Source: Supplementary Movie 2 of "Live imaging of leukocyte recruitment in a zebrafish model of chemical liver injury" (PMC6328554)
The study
The authors use transparent zebrafish larvae whose hepatocytes express the bacterial enzyme nitroreductase (NTR), which converts the pro-drug metronidazole (Mtz), added to the bath, into a cytotoxic compound. They characterise the liver damage and image immune cells in the living animal.

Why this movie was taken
It shows the liver and neutrophils of a larva after 24 h in 5 mM Mtz; a companion movie shows an untreated larva. Cyan is NTR-mTurquoise2, expressed in hepatocytes from the fabp10 promoter. Red is membrane-targeted mKate2 expressed in neutrophils from the lysC promoter; the red channel can also pick up tissue autofluorescence. The larva, about 8 days old, is anaesthetised and embedded ventral side up in agarose. Single merged view; each frame is a Z-projection of a spinning-disk confocal stack (2 µm steps). The movie covers 20 min in 61 frames, so about 20 s apart; the clock is printed at top left. Scale bar 50 µm.

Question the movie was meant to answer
What do neutrophils in and around the Mtz-treated liver do over 20 min, and do they change in shape or integrity?

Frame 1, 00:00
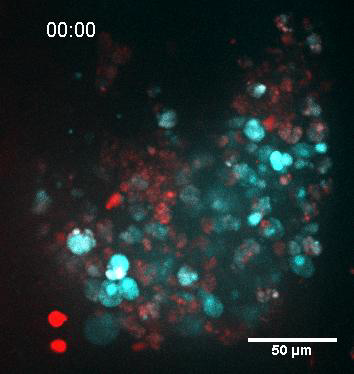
The larval liver is normally a compact sheet-like mass of polygonal hepatocytes, joined to one another around bile canaliculi and threaded by sinusoids. It is not free of neutrophils: in the companion untreated larva a dozen or so lie in and around an intact liver. Here NTR inside the hepatocytes has been converting Mtz into a toxic, DNA-damaging product for 24 h, so killing is aimed at these cells. Dying hepatocytes release damage signals, and the movie asks how neutrophils behave in that setting.

The parenchyma has already broken up. NTR-mTurquoise2 marks separate, rounded bodies instead of a continuous epithelium, some about 15 µm across and others only a few micrometres, with dark gaps between them. Several bodies cluster or carry small, very bright spheres, which suggests shrinkage and fragmentation as in apoptosis, though shape alone cannot exclude other deaths reported for NTR and Mtz, such as necroptosis or parthanatos (PMC13474575), or debris held inside phagocytes. The uneven reporter probably reflects both condensed cells and cells that have leaked or degraded the protein.

The best neutrophil candidates are two strongly mKate2-positive, compact cells about 10 µm wide at the liver's edge, one with a short point, and an elongated cell within the damaged tissue, a shape consistent with crawling. The dim, granular red signal among the hepatocyte remnants is missing from the untreated liver, so it comes with the injury; it is more likely autofluorescence or debris, possibly including neutrophil fragments. Movement cannot be judged yet.

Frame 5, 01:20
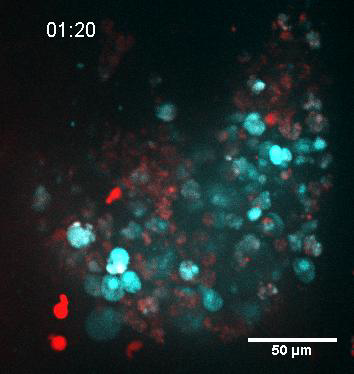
The upper of the two neutrophils at the liver's edge is repolarising. It draws in its short point and is nearly round by 00:20, then pushes out a new process in a different direction, away from its neighbour and along the liver margin. By 01:00 the process is a blunt finger roughly 6 µm long, and it persists at 01:20 while the cell body barely advances. Such a fast, sustained extension fits actin-driven pseudopod formation in a living cell that is sampling its surroundings; a bleb is less likely. Its neighbour stays round with only a small bump, and the elongated cell inside the liver hardly moves. A dimmer mKate2-positive body at the near margin bends and lengthens, so it is probably another neutrophil.

Two elongated mKate2-positive shapes each appear within the liver for a single frame, possibly cells carried through surviving vessels. The hepatocyte remnants keep their shapes and arrangement apart from a shared shift of the larva, so the breakup is not visibly advancing on this timescale.

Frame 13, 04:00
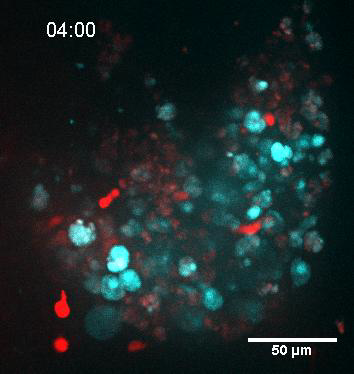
Neutrophils in the injured liver now fall into two behaviours: resident cells that reshape almost in place, and others that pass through. Strongly mKate2-positive, elongated cells appear at scattered sites for one or a few frames, and another about 14 µm long has just appeared among the hepatocyte remnants at 04:00. One visitor seems to linger from 02:00 to 02:20, then lies about 17 µm away at 02:40. That is too far for typical crawling in 20 s, so such visitors are probably carried by blood, implying that some vessels still flow. A dimmer cell in the central tissue stays from 03:40 to 04:00 and may have lodged there.

The elongated cell inside the liver briefly gains a partner. At 02:40 a second body lies end to end with it, and the joint outline is 24 µm long with nearly twice the single cell's area; by 03:00 the partner is gone, probably a passing cell that touched and moved on. The resident keeps a dumbbell shape, perhaps from squeezing through a gap, and advances only a few micrometres.

The upper neutrophil at the liver's edge partly withdraws its finger by 02:20, then re-extends it as a thin, tapered process while its body stays put, so it is probing without migrating. Its neighbour rounds up. None of these tracked cells visibly fragments, and the hepatocyte remnants are essentially unchanged.

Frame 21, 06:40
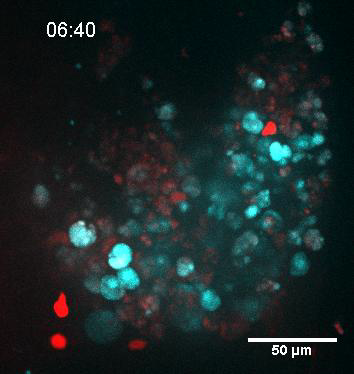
The neutrophil population in the injured liver is turning over: one lingering cell leaves while others pass and another begins to move. The dumbbell-shaped cell is nearly stationary until 04:20. At 04:40 it has swung round into a shorter, curved teardrop, and beside it, about 19 µm away, a scalloped mKate2-positive streak nearly 30 µm long crosses the parenchyma for that frame only. By 05:00 both are gone, with no new cluster of fragments, which argues against break-up. The dumbbell cell probably released its hold and was swept along a vessel, or crawled out of the imaged depth; the elongated cell about 19 µm away at 05:00 could be this one leaving. A further brief visitor at 05:40 lies partly on the line of the 04:40 streak, so a vessel that still flows probably runs there.

A compact neutrophil wedged between bright hepatocyte remnants on the far side of the liver stays round until about 05:20, then lengthens, broadens into a wedge and shifts about 5 µm toward the lobed remnant, as in slow crawling through a tight space. The dim central cell is still in place, supporting lodging. The upper edge neutrophil shortens and widens its process without migrating, and the hepatocyte remnants barely change.

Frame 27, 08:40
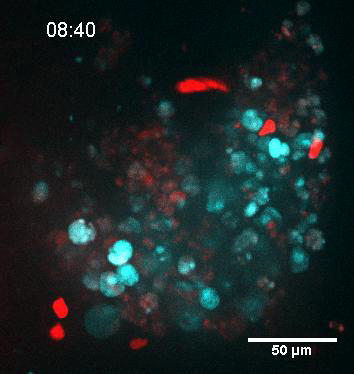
The neutrophils at the liver's edge are now drawing closer together, while others still pass through. The lower edge cell, round until now, becomes angular and creeps toward its neighbour, narrowing the gap between their centres from about 19 to 13 µm, more than the larva's shared shift explains. The upper cell keeps its process until 07:40, then withdraws it and is blunt by 08:40. This could be short-range attraction between neutrophils or coincidental crawling.

On the far side, the wedge-shaped neutrophil extends a tapered process into the gap between the bright hepatocyte remnants by about 07:20 and holds it, barely advancing, so it is probably probing that space.

A compact neutrophil appears at the liver margin only at 07:40. At 08:40 another shows as a shape nearly 30 µm long, probably one fast-moving cell smeared during the Z-stack, or a stretched cell or pair. A further cell, perhaps arriving at 08:20, now overlies remnants at the far edge. No tracked neutrophil visibly fragments, and the hepatocyte remnants barely change.

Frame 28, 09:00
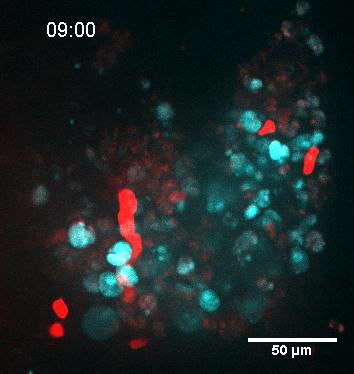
Blood flow is probably carrying another neutrophil through the damaged liver, along a line that others have already used. The stretched shape seen at 08:40 is gone, and a curved mKate2-positive band about 10 µm wide and over 40 µm long now runs through the parenchyma beside the bright hepatocyte remnants. It covers nearly all of the streak seen at 04:40 and most of the visitor at 05:40, so repeated passage along one path makes a surviving vessel more likely. A fainter stretch continues across the remnants to a patch beyond them. That is too long for one neutrophil. Its scalloped outline suggests one cell caught at successive positions during the Z-stack, though a file of cells is possible. Whether it is the 08:40 cell cannot be told.

The recent arrival at the far edge lengthens from about 12 to 17 µm and slides roughly 6 µm away from the remnant it overlay, which hardly moves. This fits rapid crawling, or creeping along a vessel wall, by an intact cell still rising into the imaged depth.

The edge pair stays close together, the wedged neutrophil holds its tapered process, and the dim central cell remains lodged. The hepatocyte remnants show no further breakdown.

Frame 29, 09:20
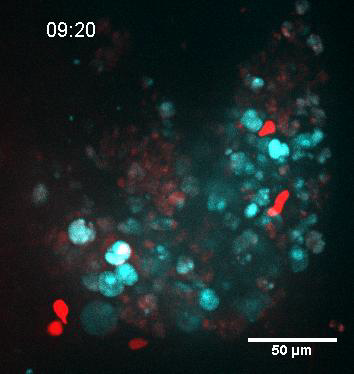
The long mKate2-positive band vanishes within 20 s, leaving no trail of fragments and no displaced hepatocyte remnants. This supports a neutrophil in fast transit through a vessel over a cell breaking up or a file of crawling cells. Strong mKate2 signal now overlaps the bright remnant beside its path, perhaps part of a neutrophil lying above or below it; the projection cannot show engulfment.

The far-edge neutrophil also leaves its site, and a cell of similar length, about 15 µm, appears roughly 30 µm away among the remnants. If it is the same cell, that is too fast for crawling, so my earlier reading of rapid crawling is less likely than loose attachment to a vessel wall followed by release into flow. It could instead be a different cell.

At the liver's edge, the upper neutrophil extends a thin, tapered process alongside its neighbour, which rounds up. This fits renewed probing, possibly with contact. The wedged and dim central cells stay put, both intact.

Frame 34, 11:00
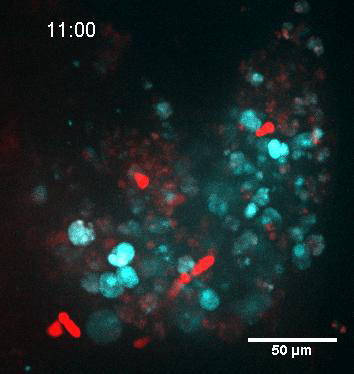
The upper neutrophil at the liver's edge has switched from probing to crawling. Its thin process thickens at the tip by 10:00, the cell becomes a narrow-waisted dumbbell at 10:20, and by 11:00 it is a rod about 17 µm long, with its rear drawn forward. Its centre moves about 10 µm past its neighbour, which stays put and turns angular again. The body probably flowed into the anchored process through a tight gap.

Elsewhere, long mKate2-positive streaks occupy the same oblique path at 09:40 and 11:00, with nothing there in between. A second track used repeatedly strengthens the case for perfused vessels. The 11:00 streak is beaded, but this more likely reflects a moving cell sampled during the Z-stack, or a file of cells, than fragmentation. Compact cells also appear in the central tissue at 10:20 and 11:00, absent at 10:40, and the small patch of mKate2 at the far edge at 11:00 lies where the 08:20 arrival first showed.

The signal over the lobed remnant at 09:20 fades by 09:40, returns weakly at 10:20, and overlies its neighbour at 10:40, the same two remnants the long band crossed at 09:00. Cells passing over or under them are likelier than engulfment. The wedged and dim central neutrophils remain in place, intact.

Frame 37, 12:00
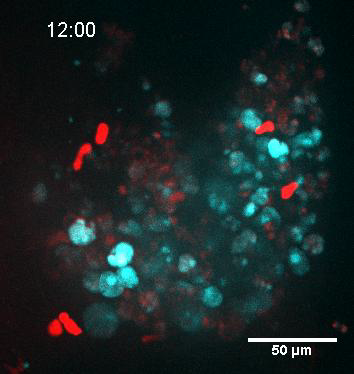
Neutrophils in the injured liver show an intermediate behaviour: slow, stop-and-go transit, probably through narrow surviving vessels. Two sausage-shaped cells appear end to end near the liver margin at 11:40. By 12:00 the rear cell appears to occupy the leader's former position, while the leader, now thin and waisted, lies about 17 µm further on, partly over the place where an elongated cell was seen at 05:00. That is faster than typical crawling, and moving in file suggests a shared channel that squeezes them, although their identities cannot be proved. A compact cell seen nearby at 11:00 shifts about 8 µm by 11:20 and then disappears; it may be one of the pair.

On the far side, a second neutrophil is following the route of the 08:20-09:20 cell. It first shows at the same far-edge spot at 11:00, lies exactly where that cell lay by 11:20, travels about 18 µm by 11:40 and then nearly stops. Two cells taking one path point to a vessel there, and the stop fits arrest by adhesion or a constriction at a place the first cell passed.

The beaded streak vanishes by 11:20 without fragments, favouring transit. The upper edge neutrophil stays elongated beside its neighbour, so its advance has paused. The wedged and dim central cells remain, and the hepatocyte remnants barely change.

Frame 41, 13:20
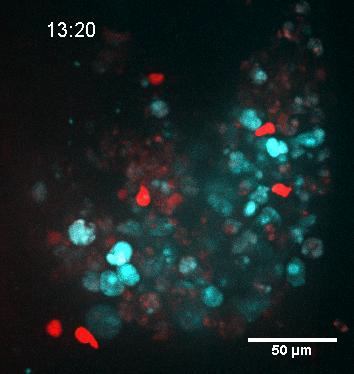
The upper neutrophil at the liver's edge has resumed crawling, which suggests its motility runs in repeated cycles of extension, body advance and rear retraction. It loses its waist by 12:40, then rebuilds a tapered front with a rounded body behind. It moves about 12 µm along the margin while its neighbour stays put, and a clear gap opens between them. Any attraction between the two was therefore brief, or their earlier approach was coincidental.

On the far side, the newly stopped neutrophil turns from an oblique rod into a triangle, then a blunt shape lying in a new direction, and creeps about 4-5 µm back into the tissue. Active repolarisation favours adhesion over passive trapping.

Transit continues: the leader of the file is gone by 12:20, while its follower pauses there and leaves by 12:40. Two compact neutrophils appear at 13:20, one a teardrop near the still-lodged dim central cell. The wedged cell also remains. No tracked neutrophil fragments, and the hepatocyte remnants barely change.

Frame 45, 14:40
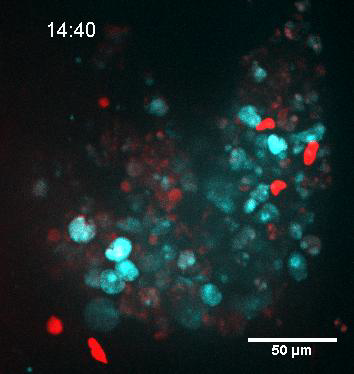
The upper-edge neutrophil's stop-and-go crawl now runs through a full cycle in about 80 s. Its tapered front thickens at 13:40, the cell is waisted at 14:00 as its body passes forward, and by 14:20 it is a slim spindle with its rear drawn in. It covers about 12 µm, roughly 9 µm/min, a typical neutrophil crawling speed. Its round neighbour stays behind as the distance between their centres widens from about 19 to 28 µm, further weakening lasting attraction.

A third neutrophil is now entering the far-edge route. A small round mKate2 signal appears at 14:20 where the earlier two first showed at 08:20 and 11:00, and at 14:40 a cell about 14 µm long lies where both of them passed. Probably one vessel opens into the imaged depth here and delivers them one after another.

Both compact cells seen at 13:20 are gone by 13:40 without fragments, consistent with transit. Elsewhere, a body about 6 µm wide brightens in place from 14:00; it could be part of a neutrophil rising into view or a fragment.

The wedged and arrested neutrophils reshape almost in place, intact, and the hepatocyte remnants barely change.

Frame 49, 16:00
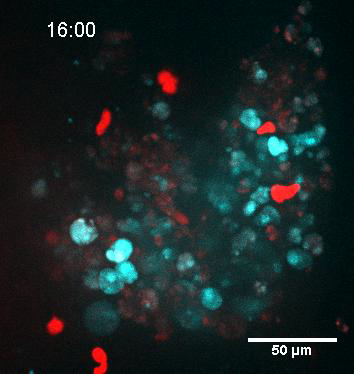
Two neutrophils have come together in the damaged parenchyma, probably because they share one channel. The far-edge cell slips about 16 µm between 15:00 and 15:20, too fast for typical crawling, and meets the arrested neutrophil, which had entered by the same route. It has run up behind a cell that was blocking or holding to the vessel, so the meeting needs no attraction between them, though attraction is not excluded. The joint outline then shortens from about 21 to 17 µm as it thickens, suggesting the newcomer packs against or over the first cell. Contact or fusion cannot be resolved in projection.

The dim central cell finally gives way: it elongates and slides about 10 µm by 15:20, then nearly stops, fitting lodging that yields and catches again. The body that brightened from 14:00 is an intact neutrophil rather than a fragment, for it lengthens into a rod about 15 µm long and advances.

The upper edge cell builds another waist and hooks out of view, leaving its neighbour behind. A bilobed neutrophil, or a pair, arrives at 16:00. One far-edge hepatocyte remnant turns on its side without fragmenting, perhaps nudged; the wedged neutrophil holds its place.

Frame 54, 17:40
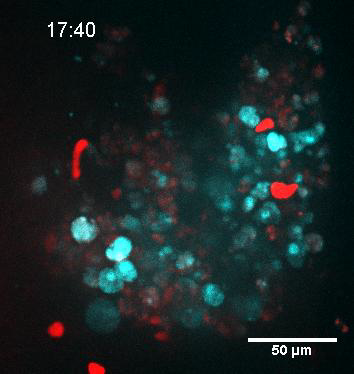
An intact neutrophil is now crawling persistently around a corner near the liver margin, probably guided by a narrow vessel or tissue gap. This is the rod seen earlier: its leading end thickens by 16:40, swings sideways at 17:00, then turns again as the body feeds through a nearly fixed bend. It stretches to more than 20 µm and its centre advances about 25 µm in 100 s, fast for crawling, so flow may assist, though the smooth, stepwise advance favours active motility. By 17:40 it lies over the places taken by the elongated cell at 05:00 and the leading cell at 12:00, so the corner is a standing path, more likely a vessel.

Other cells still pass through. The bilobed shape is gone by 16:20, and compact cells appear briefly at scattered sites without leaving fragments. The dim central cell creeps about 12 µm further by 17:20 and is lost at 17:40, so its lodging was temporary.

The far-edge pair remains one broad outline and the wedged neutrophil stays put, while the hooked edge cell continues leaving view. One far-edge hepatocyte remnant now shows a compact bright part against a dimmer body, which could be rotation or condensation; the others barely change.

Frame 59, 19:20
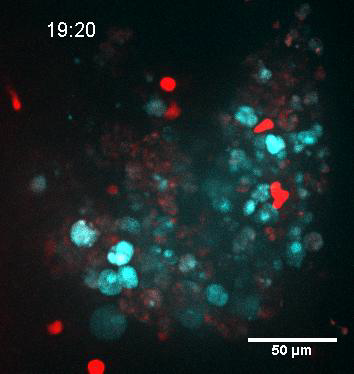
Two neutrophils that had come together at the far edge of the liver are reorienting as one mass. Their joint outline stays broad until 18:20. It becomes triangular by 18:40, then pushes a lobe between the neighbouring hepatocyte remnants while the opposite point retracts. By 19:20 its long axis, still about 15 µm, has turned nearly a right angle. The lobe enters the stretch where the first far-edge cell lay at 09:20, so the pair is probably moving on along the same channel past the point where it was held, not opening a new gap. Its smooth, continuous edge and lack of shed pieces favour reshaping of live cells over fragmentation.

The cornering neutrophil, over 20 µm long, is gone by 18:00, too quickly for crawling. It probably crept along a vessel wall and then released into flow.

At the liver's edge the hooked cell stays partly out of view, so its full shape cannot be judged. Its former neighbour, round and steady until now, dims and shrinks in outline from about 51 to 38 µm² between 18:00 and 19:20, without shedding pieces; it may be sinking below the imaged depth or losing its reporter. Three more neutrophil signals appear together at 19:20, one comet-shaped, so recruitment or transit continues. The wedged neutrophil and the hepatocyte remnants barely change.

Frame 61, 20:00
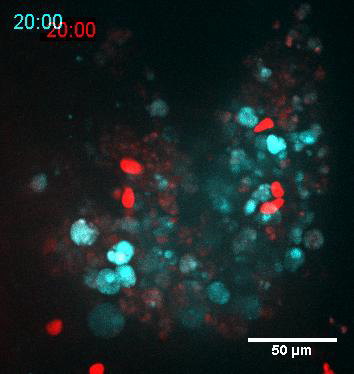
The two neutrophils packed together at the far edge are separating again, so each had kept its own membrane and fusion is now unlikely. Their joint mass bends around the neighbouring hepatocyte remnants into a C by 19:40, largely over the place where an earlier cell lay at 09:20. By 20:00 a thin dark cleft divides it into two smooth bodies about 9 and 14 µm long. Because a second cell was seen joining the first, parting fits better than one cell breaking up. The lower cell now overlies a remnant, but engulfment cannot be judged in projection.

Traffic continues: the comet-shaped cell is gone by 19:40, and a large oval body appears for that frame only, close to where a small round signal showed at 19:00 and other cells passed at 04:00 and 16:40. Two intact oval neutrophils lie about 18 µm apart in the central tissue at 20:00, probably brought by surviving vessels. The wedged neutrophil holds its place. The round neutrophil left at the liver's edge also stays put but remains dim and small, its outline about two thirds of what it was at 16:00; it has no visible fragments, yet its integrity is now uncertain.

Over 20 min, neutrophils linger, crawl, lodge and pass through, changing shape without any tracked cell visibly fragmenting. The hepatocyte breakup largely predates the movie.

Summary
Hepatocyte NTR turns Mtz into a toxin, so killing is aimed at the liver's own cells. After 24 h the epithelium is already rounded, separate remnants (00:00), and these barely change by 20:00; the main breakup predates the movie. Neutrophils work among these remnants in several ways. Some stay and reshape: one wedged between two bright remnants lengthens and extends a process, but hardly leaves its site. An edge neutrophil probes until about 09:20, then crawls in stop-and-go cycles of extension, waisting and rear retraction (11:00-14:40), before moving partly out of view. Others lodge, creep and vanish, such as the dim central cell (lost at 17:40). Many appear for one or a few frames, sometimes as long streaks (04:40, 08:40, 09:00, 09:40, 11:00), probably carried through surviving vessels. Three neutrophils in turn enter at one far-edge spot and follow one route (08:20, 11:00, 14:20); the second stops, the third runs into it at 15:20, and the two move on as one mass and look separate at 20:00. Attraction by damage signals is plausible but was not tested here.

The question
Partly answered. Neutrophils linger, probe, crawl, lodge and pass through, and they clearly change shape: compare the edge cells at 00:00, 08:40, 11:00 and 16:00. Integrity is less certain. No tracked neutrophil visibly fragments, and apparent breaks have other explanations: the beaded streak at 11:00 vanishes by 11:20 without debris, and the two bodies at 20:00 follow an observed joining. One round edge cell dims and shrinks after about 17:00, which could be sinking out of the imaged depth or loss of integrity. Cells lost between frames cannot be followed. The dim granular red signal, present from 00:00, is absent from the companion untreated liver, so it belongs to the injury, but it could be autofluorescence, hepatocyte debris or older neutrophil fragments.

The untreated larva limits what can be blamed on the injury. Its intact liver also holds many neutrophils, at a similar density per field, and they too crawl, change shape, vanish between frames and form long streaks, with more elongated outlines than here. With one larva per condition, the movies show neither net recruitment nor a behaviour found only after injury.

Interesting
Neutrophils repeatedly use the same paths: the oblique track (09:40, 11:00), the line of the 09:00 band, over 40 µm long (also 04:40, 05:40), the margin corner (05:00, 12:00, 17:40) and the far-edge route. This suggests sinusoids or other vessels remain perfused after hepatocyte loss. Fairly sure of shared paths, moderately sure they are vessels; test with an endothelial reporter, an injected vascular dye and faster imaging.

The wedged neutrophil holds its place among bright remnants throughout, while others leave. It could be retained by local signals, nibbling at debris, or simply trapped. Sure that it stays, unsure why. Single-plane imaging at high resolution with a phagosome or acidification sensor, plus blocking integrins or chemoattractant receptors, could separate these.

Two neutrophils meet, reorient together and then appear separate (15:20-20:00), whereas the edge pair draws closer and then parts (08:40-14:40). For the first pair, queueing in a shared channel is the simplest reading. Signalling is possible: clustering neutrophils in zebrafish wounds pass calcium and leukotriene B4 signals between them (PMC7372224). Low confidence in signalling here; test with photoconverted single cells, calcium reporters, leukotriene inhibition and comparison with random encounter rates.

